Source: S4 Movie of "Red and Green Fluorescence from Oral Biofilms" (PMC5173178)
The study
The authors grow mixed-species biofilms from human donor saliva in microfluidic flow channels (BioFlux) and record biomass and autofluorescence under different growth conditions. Saliva was sonicated, loaded and left 1 h at 37°C for attachment; medium then flowed through at 0.5 dyn/cm2.

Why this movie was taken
It is the example for artificial saliva medium with 0.2% sucrose, without oxygen, imitating caries-promoting conditions. Other movies show serum or aerobic sucrose. It is a single panel: grey is brightfield (20x objective), where denser material looks darker; overlaid red is unstained autofluorescence (excitation 405 nm, emission around 630 nm). Brightness and contrast were adjusted for display. The paper states one image every 10 min for 12 h, starting after the attachment hour, but the file has 121 frames, more than this gives, so frame timing is uncertain. No clock or scale bar is visible in the frames supplied. The donor is not stated.

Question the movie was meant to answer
How does material in the channel change over time under these conditions, and is there any red signal, when and where?

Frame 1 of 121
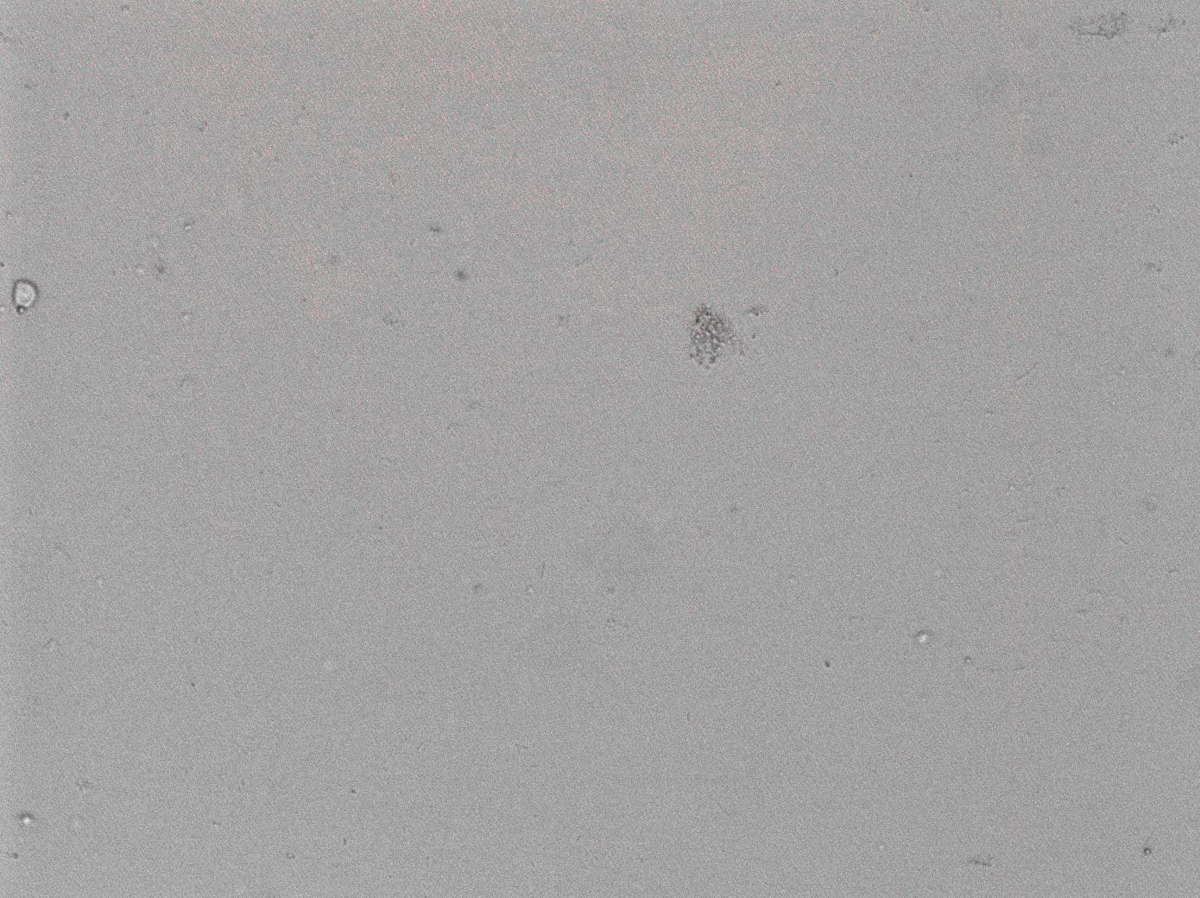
The system is a young oral community: salivary bacteria that have had an hour to settle on a channel wall and must now hold on and grow under gentle flow. In oral biofilms generally, pioneers such as streptococci bind adsorbed salivary proteins, divide into microcolonies and give later species something to attach to. Sucrose feeds them in two ways: they ferment it to acid, and extracellular glucosyltransferases turn it into sticky glucans that bind cells together. The experiment asks how biomass builds on this diet without oxygen, and whether the community becomes autofluorescent. Emission near 630 nm under 405 nm light is typical of porphyrins, intermediates of heme metabolism that some oral bacteria accumulate, but the signal alone does not identify the molecule or species.

Colonization is at its sparsest here. Most of the wall is bare, with scattered specks and short threads that are probably single cells, short chains or salivary debris. One granular cluster with a few satellites is probably a bacterial aggregate that survived sonication, or bacteria on an epithelial fragment; a looser patch lies far from it. The cells show no convincing autofluorescence: the faint speckle spreads over empty wall and does not follow the cluster, so it is likely background.

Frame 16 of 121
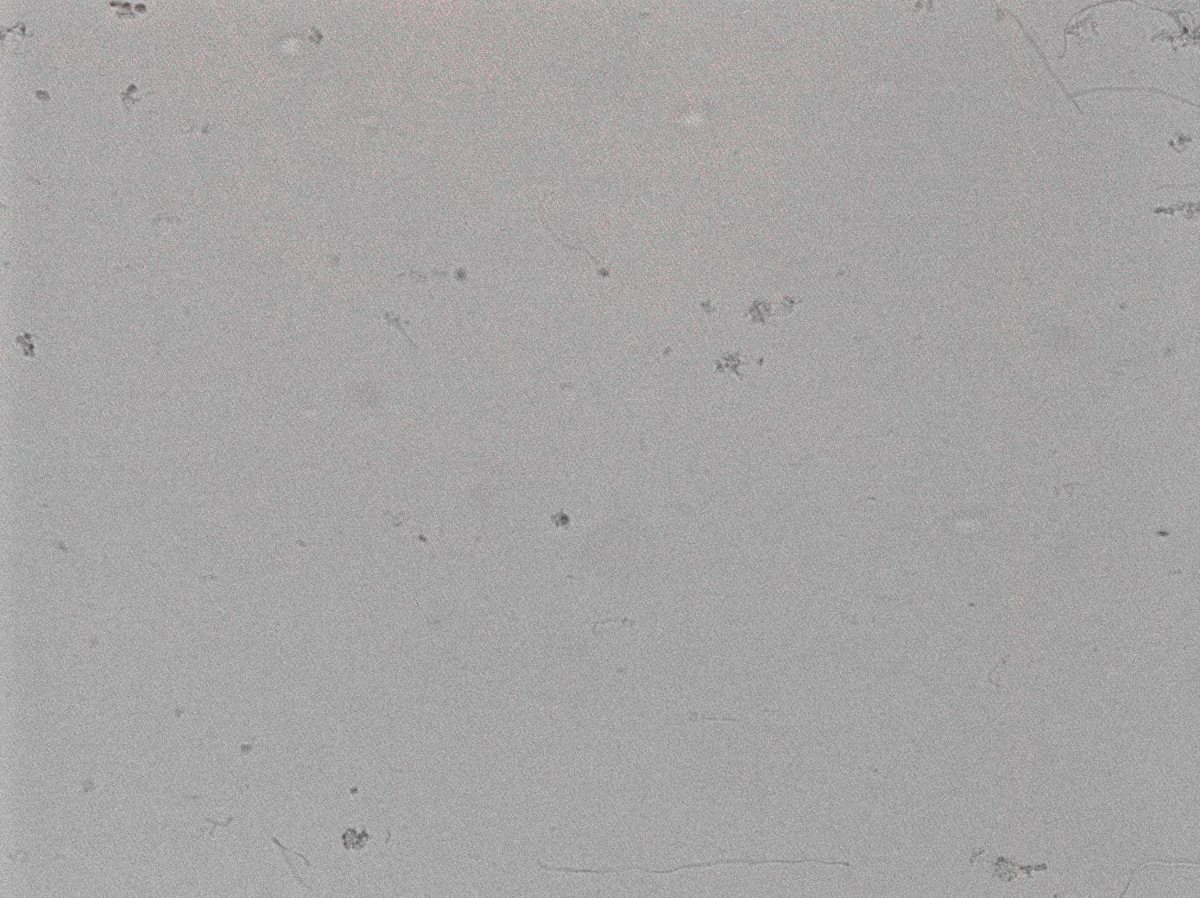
The community is growing and shedding at once, so cover rises little. The original cluster spread slightly at first, then most of it was lost within one frame interval, leaving pieces at its margin and its satellite. Such abrupt loss suggests detachment: drag probably exceeded a weak hold on the wall, though impact from drifting material is possible. The remnants then enlarged into small clumps, so the wall-bound cells are probably dividing; captured cells may add to them.

Elsewhere, specks have become compact microcolonies, and long threads now extend over the wall. One thread kept its upstream end in place while it lengthened nearly threefold over six frames, then was gone by the next. Steady lengthening from a fixed end favours a growing chain or filament over the debris suggested earlier for some threads. It could be chained streptococci or a filamentous rod; brightfield cannot tell. Sucrose-derived glucans may help clumps cohere, but no matrix is visible.

The first clear red autofluorescence passes through here: at frame 12 an irregular fragment carries a bright red edge, in that frame only. It was carried in, perhaps salivary debris or old plaque, and was not made by these cells. The clumps show no autofluorescence of their own, only the diffuse background speckle.

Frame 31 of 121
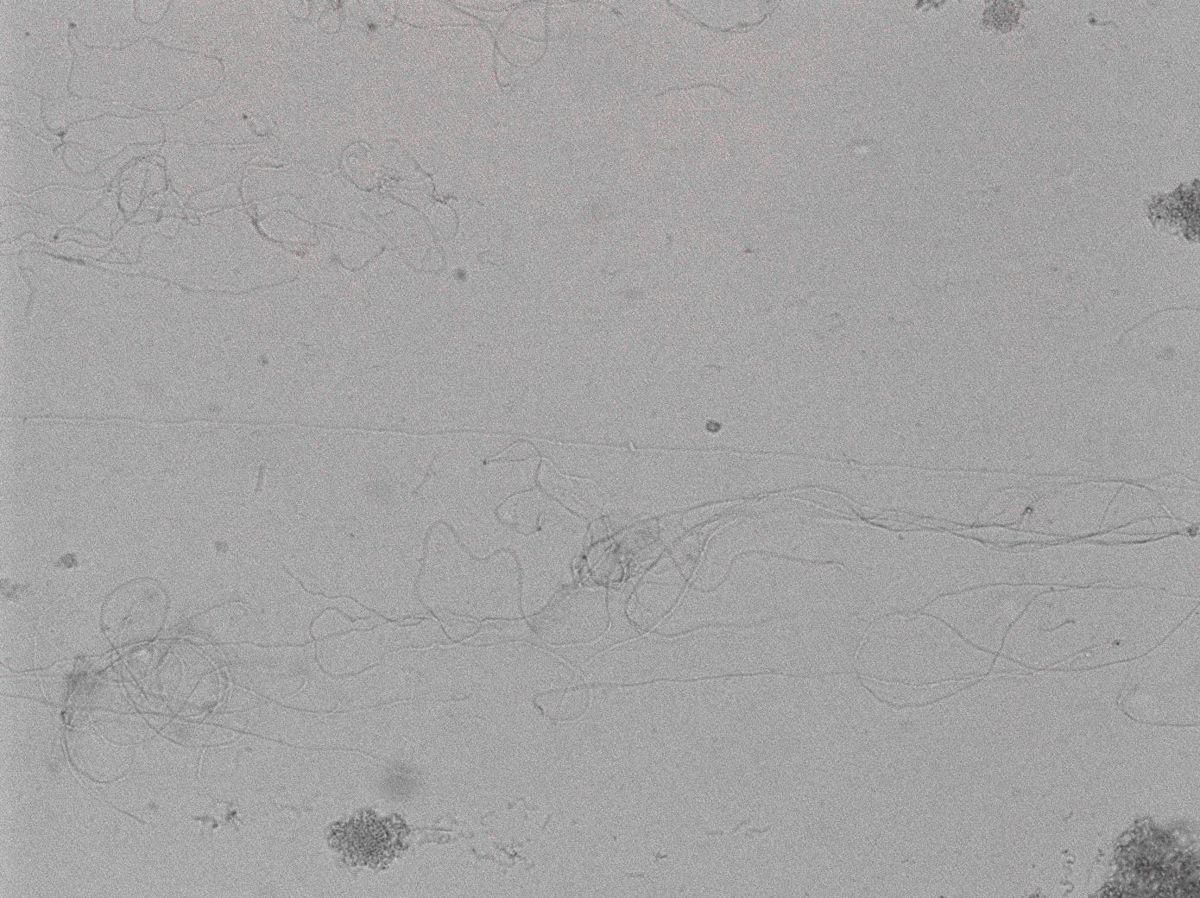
The community is now building biomass in two ways: anchored microcolonies that enlarge in place, and a mobile network of filaments. The lower microcolony grew steadily, its area and darkness together doubling about every three frames until frame 27, and the masses at the margins grew too. Such sustained exponential growth fits division, with capture of passing cells perhaps adding some. The filaments form loops, bundles and tangles that differ at each moment. The two large tangles appeared too fast for growth on the spot, so they probably grew elsewhere, drifted in and snagged. Most long strands share one axis, probably that of flow, so a free strand's apparent lengthening may be sliding or stretching rather than growth.

Loss is clustered: between frames 27 and 28 the central clump and several upper ones vanished, while the lower colony lost most of its density and became looser. Blurred material was passing over the field just before, so a flow disturbance or dragging filaments could have stripped weakly held cells. The lower colony then resumed growth at about its former pace.

The surviving clumps show no convincing autofluorescence. Clumps at the upper margin carried at most a small red spot, in a few frames only.

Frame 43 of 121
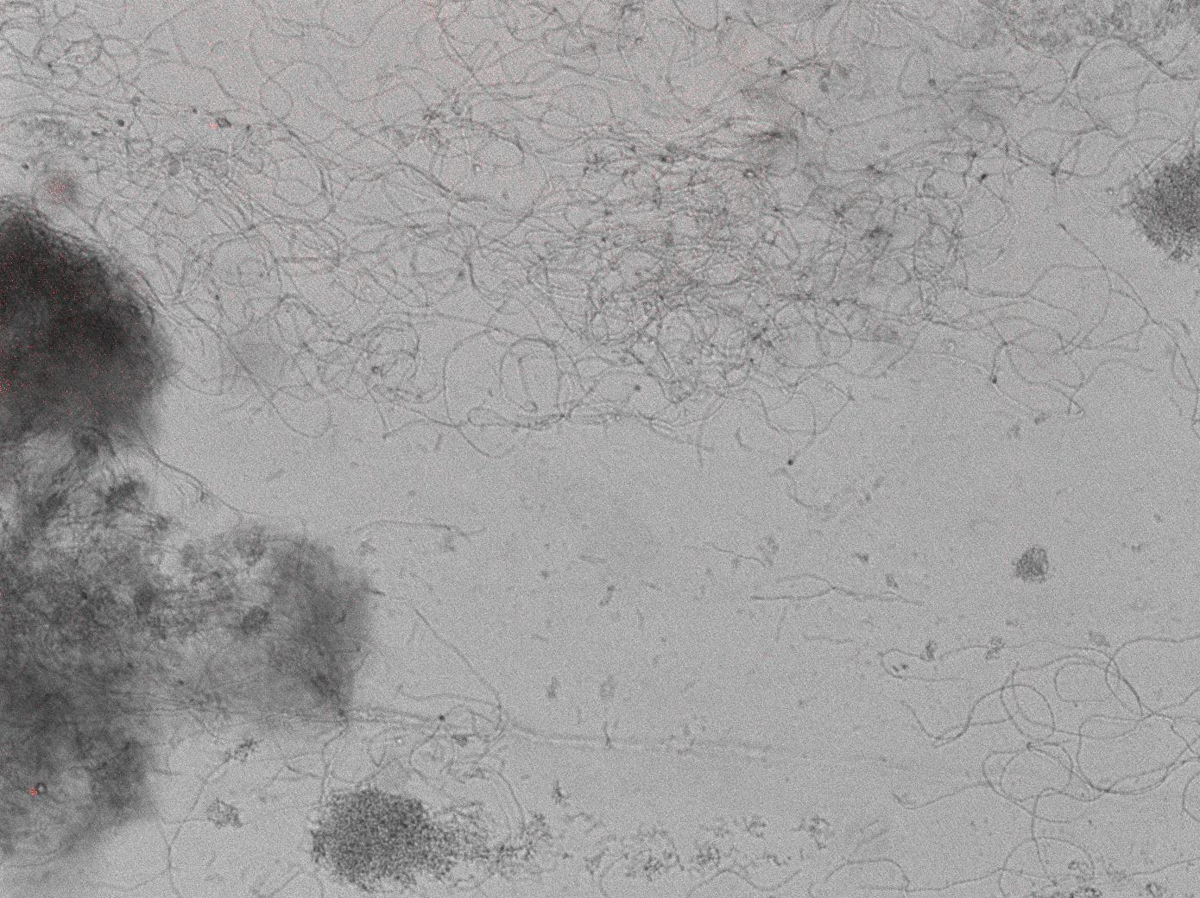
The community grows on the wall, then is overtaken by two disturbances in succession. Until frame 41, division probably drove much of the gain: the lower colony kept doubling in density about every three frames and built a trail along the strand axis, perhaps of shed daughters settling downstream. A short isolated filament also lengthened and then kinked at one spot, better evidence of filament growth than the drifting strands. The upper filaments became a dense mesh, probably by growth plus capture of passing strands and granules.

Between frames 41 and 42 the lower-right colony and much of the lower mesh disappeared, and the surviving colonies lost much of their density, consistent with stripping by drag or altered flow. A rounded body and granular fragments had arrived at the upstream margin by then. The huge mass appeared only in the next interval, far too fast for local division; it is probably biofilm detached elsewhere and snagged here. The surviving colonies were already regaining density as it came.

Red autofluorescence came with particles: a small granule beside the upper marginal clump at frames 34 and 35, then brighter granules that entered with a drifting tangle at frames 39 to 41 and were gone by 42. Their abrupt arrival and loss suggest carried particles rather than gradual porphyrin build-up. The mass itself shows only faint, ambiguous speckle.

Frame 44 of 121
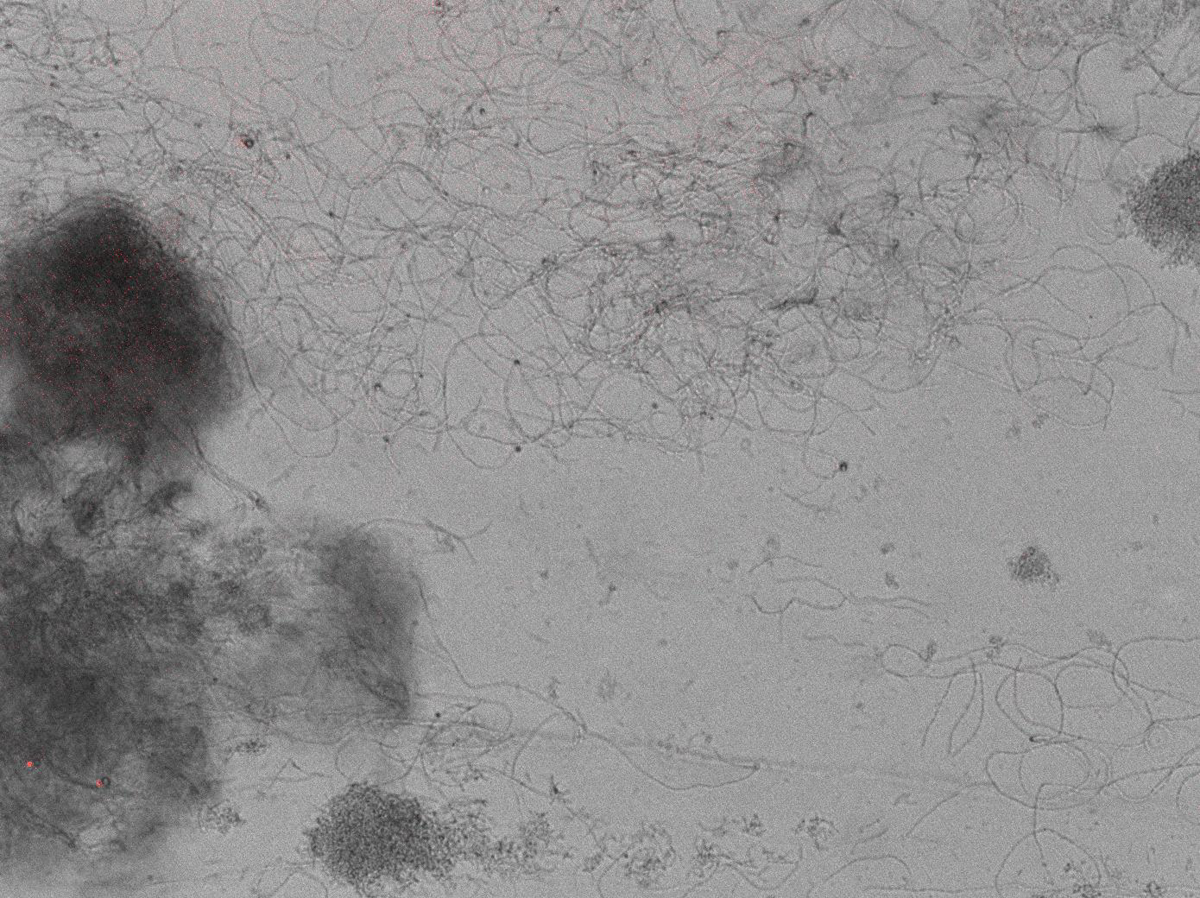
The snagged mass is creeping along the channel as one cohesive body, so its earlier arrest was only partial. Its lobes advanced together and kept most of their shape, while the anchored colonies stayed put. The lobes did not move by quite the same distance, so the mass probably deforms slightly as drag pulls against remaining attachments. Entangled filaments, and perhaps glucans made from sucrose, could provide that cohesion; the filaments are visible, a glucan matrix is not. It moves toward the side where the lower colony's trail extends, which supports that side being downstream.

The free filaments again changed loops and positions, consistent with flow rearranging them. The anchored colonies do more than hold on: both the lower colony and the one at the downstream margin become denser in this single interval, regrowing after they were stripped. Division, perhaps with some recapture of cells, would explain it.

A red-fluorescent granule in the lower mass apparently travelled with it, and a second is now visible nearby. This supports carried particles, though they can persist once trapped. The dark upper lobe's speckle remains too faint and grainy to establish autofluorescence.

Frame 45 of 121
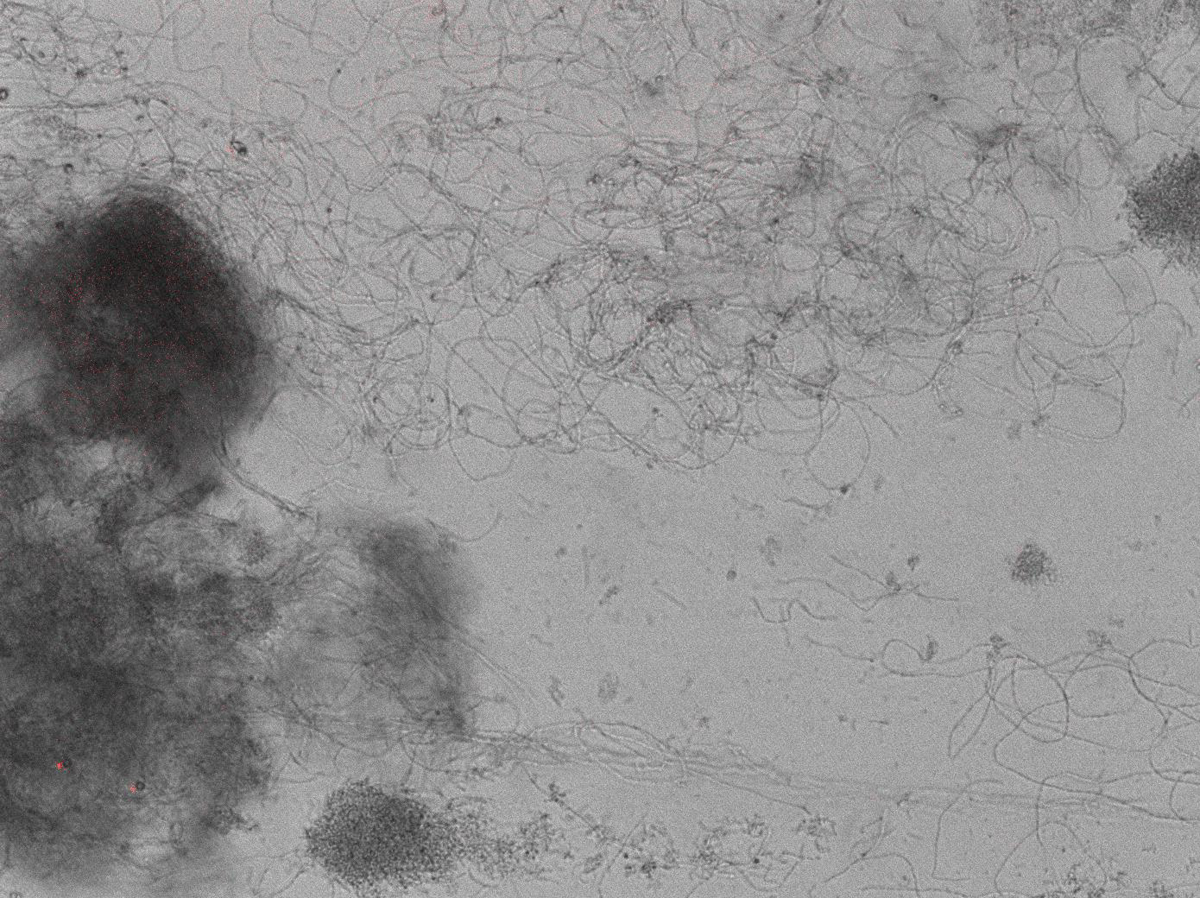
The snagged mass is still creeping downstream, and it is now stretching. Its leading lobe advanced somewhat farther than the dark upper lobe, and the material joining it to the lower body looks more drawn out, with strands running toward the lobe. Drag is probably pulling on a soft, entangled body that is still partly held upstream. Biofilms elsewhere often yield like this as viscoelastic materials, but one short interval cannot separate slow flow from slipping attachments.

The upper lobe now presses into the mesh, where filaments at its edge have gathered into bundles; it is probably dragging or compressing the network. The anchored colonies did not move, so their hold withstands the present flow, and they thickened again by about as much as in the interval before. Regrowth on the wall therefore continues beside the sliding mass.

Both red-fluorescent granules travelled with the lower body and nearly kept their spacing, which supports their being trapped in or on it. Each lies beside a dark particle, probably its source. The upper lobe's grainy speckle remains inconclusive.

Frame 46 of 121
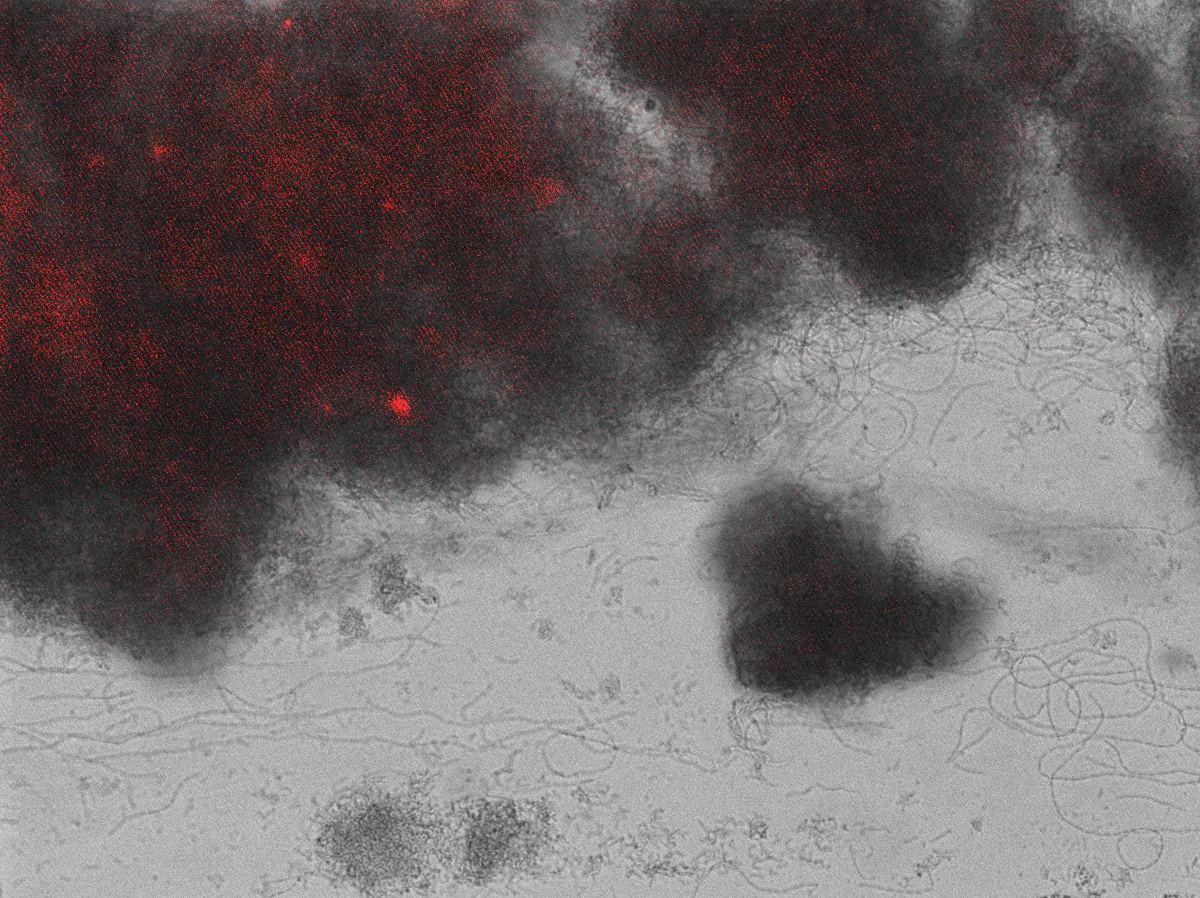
A far larger load of biofilm has swept in and lodged over the filament mesh, while the earlier lower body has gone, probably torn loose or merged into the new mass. Local division could not supply this much in one interval, so large pieces are probably sloughing upstream; a separate compact clump may be a broken-off fragment. Filaments along the mass's edge look crowded, consistent with pushing or trapping.

The anchored community was damaged: the lower colony thinned and now has a dense partner just downstream, probably displaced cells, and the small isolated colony is no longer visible. Their hold therefore has limits, contrary to my last note. Some looped filaments stayed put and are probably attached.

The new mass carries clear red autofluorescence in patches and bright foci, which the equally dark separate clump largely lacks, so darkness alone does not explain it. The fluorophore, possibly porphyrin, probably accumulated in upstream biofilm before arrival. Thickness may strengthen the signal.

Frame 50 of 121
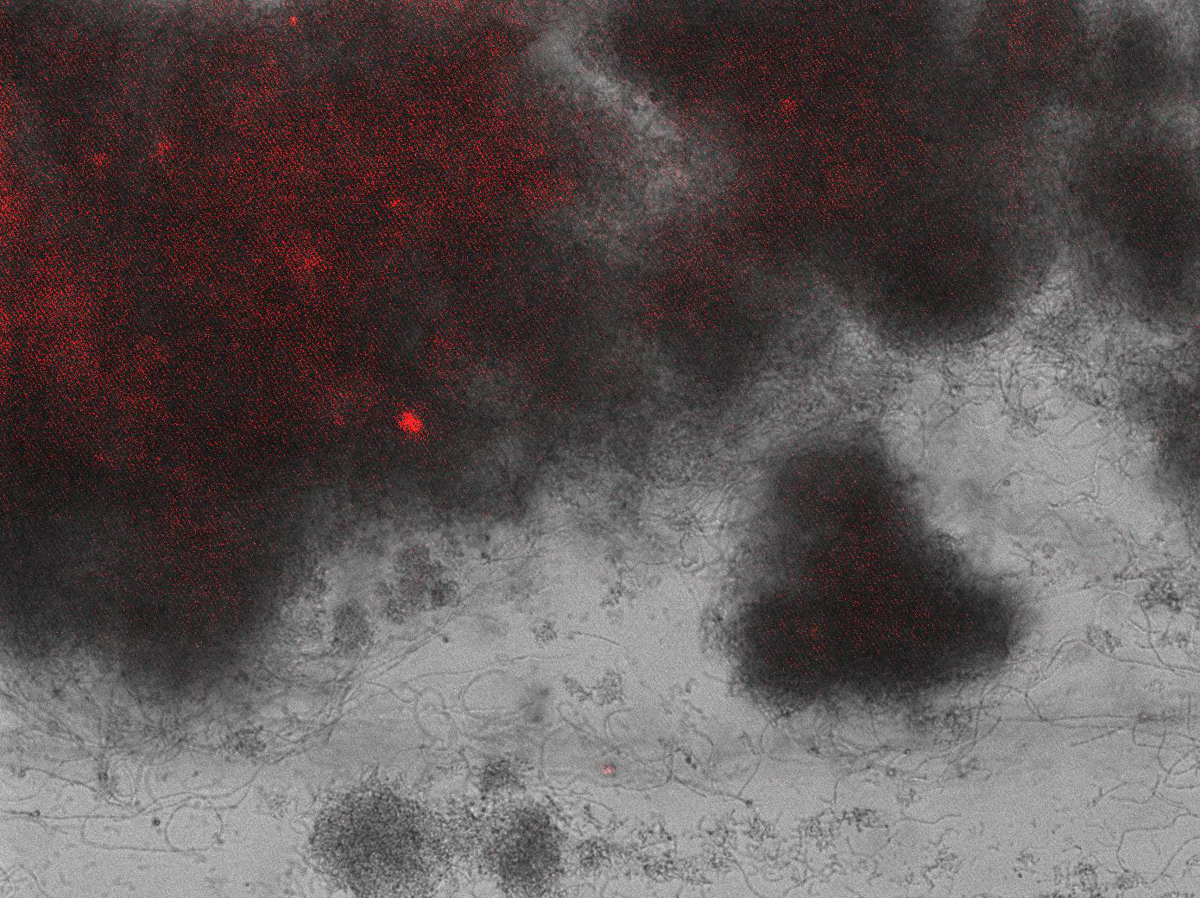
The biofilm has lodged, and slower change has replaced wholesale arrival. The large mass now spreads outward rather than sliding as one body: its red foci drift slightly apart, the lowest moving most, while its margins advance and fill with filaments. Division probably contributes, with capture of passing cells, though settling and flattening under drag could also spread it. The separate clump likewise enlarges, gains a fuzzy fringe and extends toward the mass, where filaments are crowding the gap.

On the wall, the two lower colonies regain density, and a small clump that lodged beside the downstream one early in the interval persists, so the surviving cells probably still grow. The looped filaments I judged attached have largely rearranged or gone, so their hold was weaker than I thought.

The clump's interior gains a weak red speckle over successive frames, while nearby bare wall stays nearly clear. This could be fluorophore, perhaps porphyrin, accumulating in place, but thickening would also strengthen it. The large mass stays patchily autofluorescent, with some foci dimmer, possibly from focus.

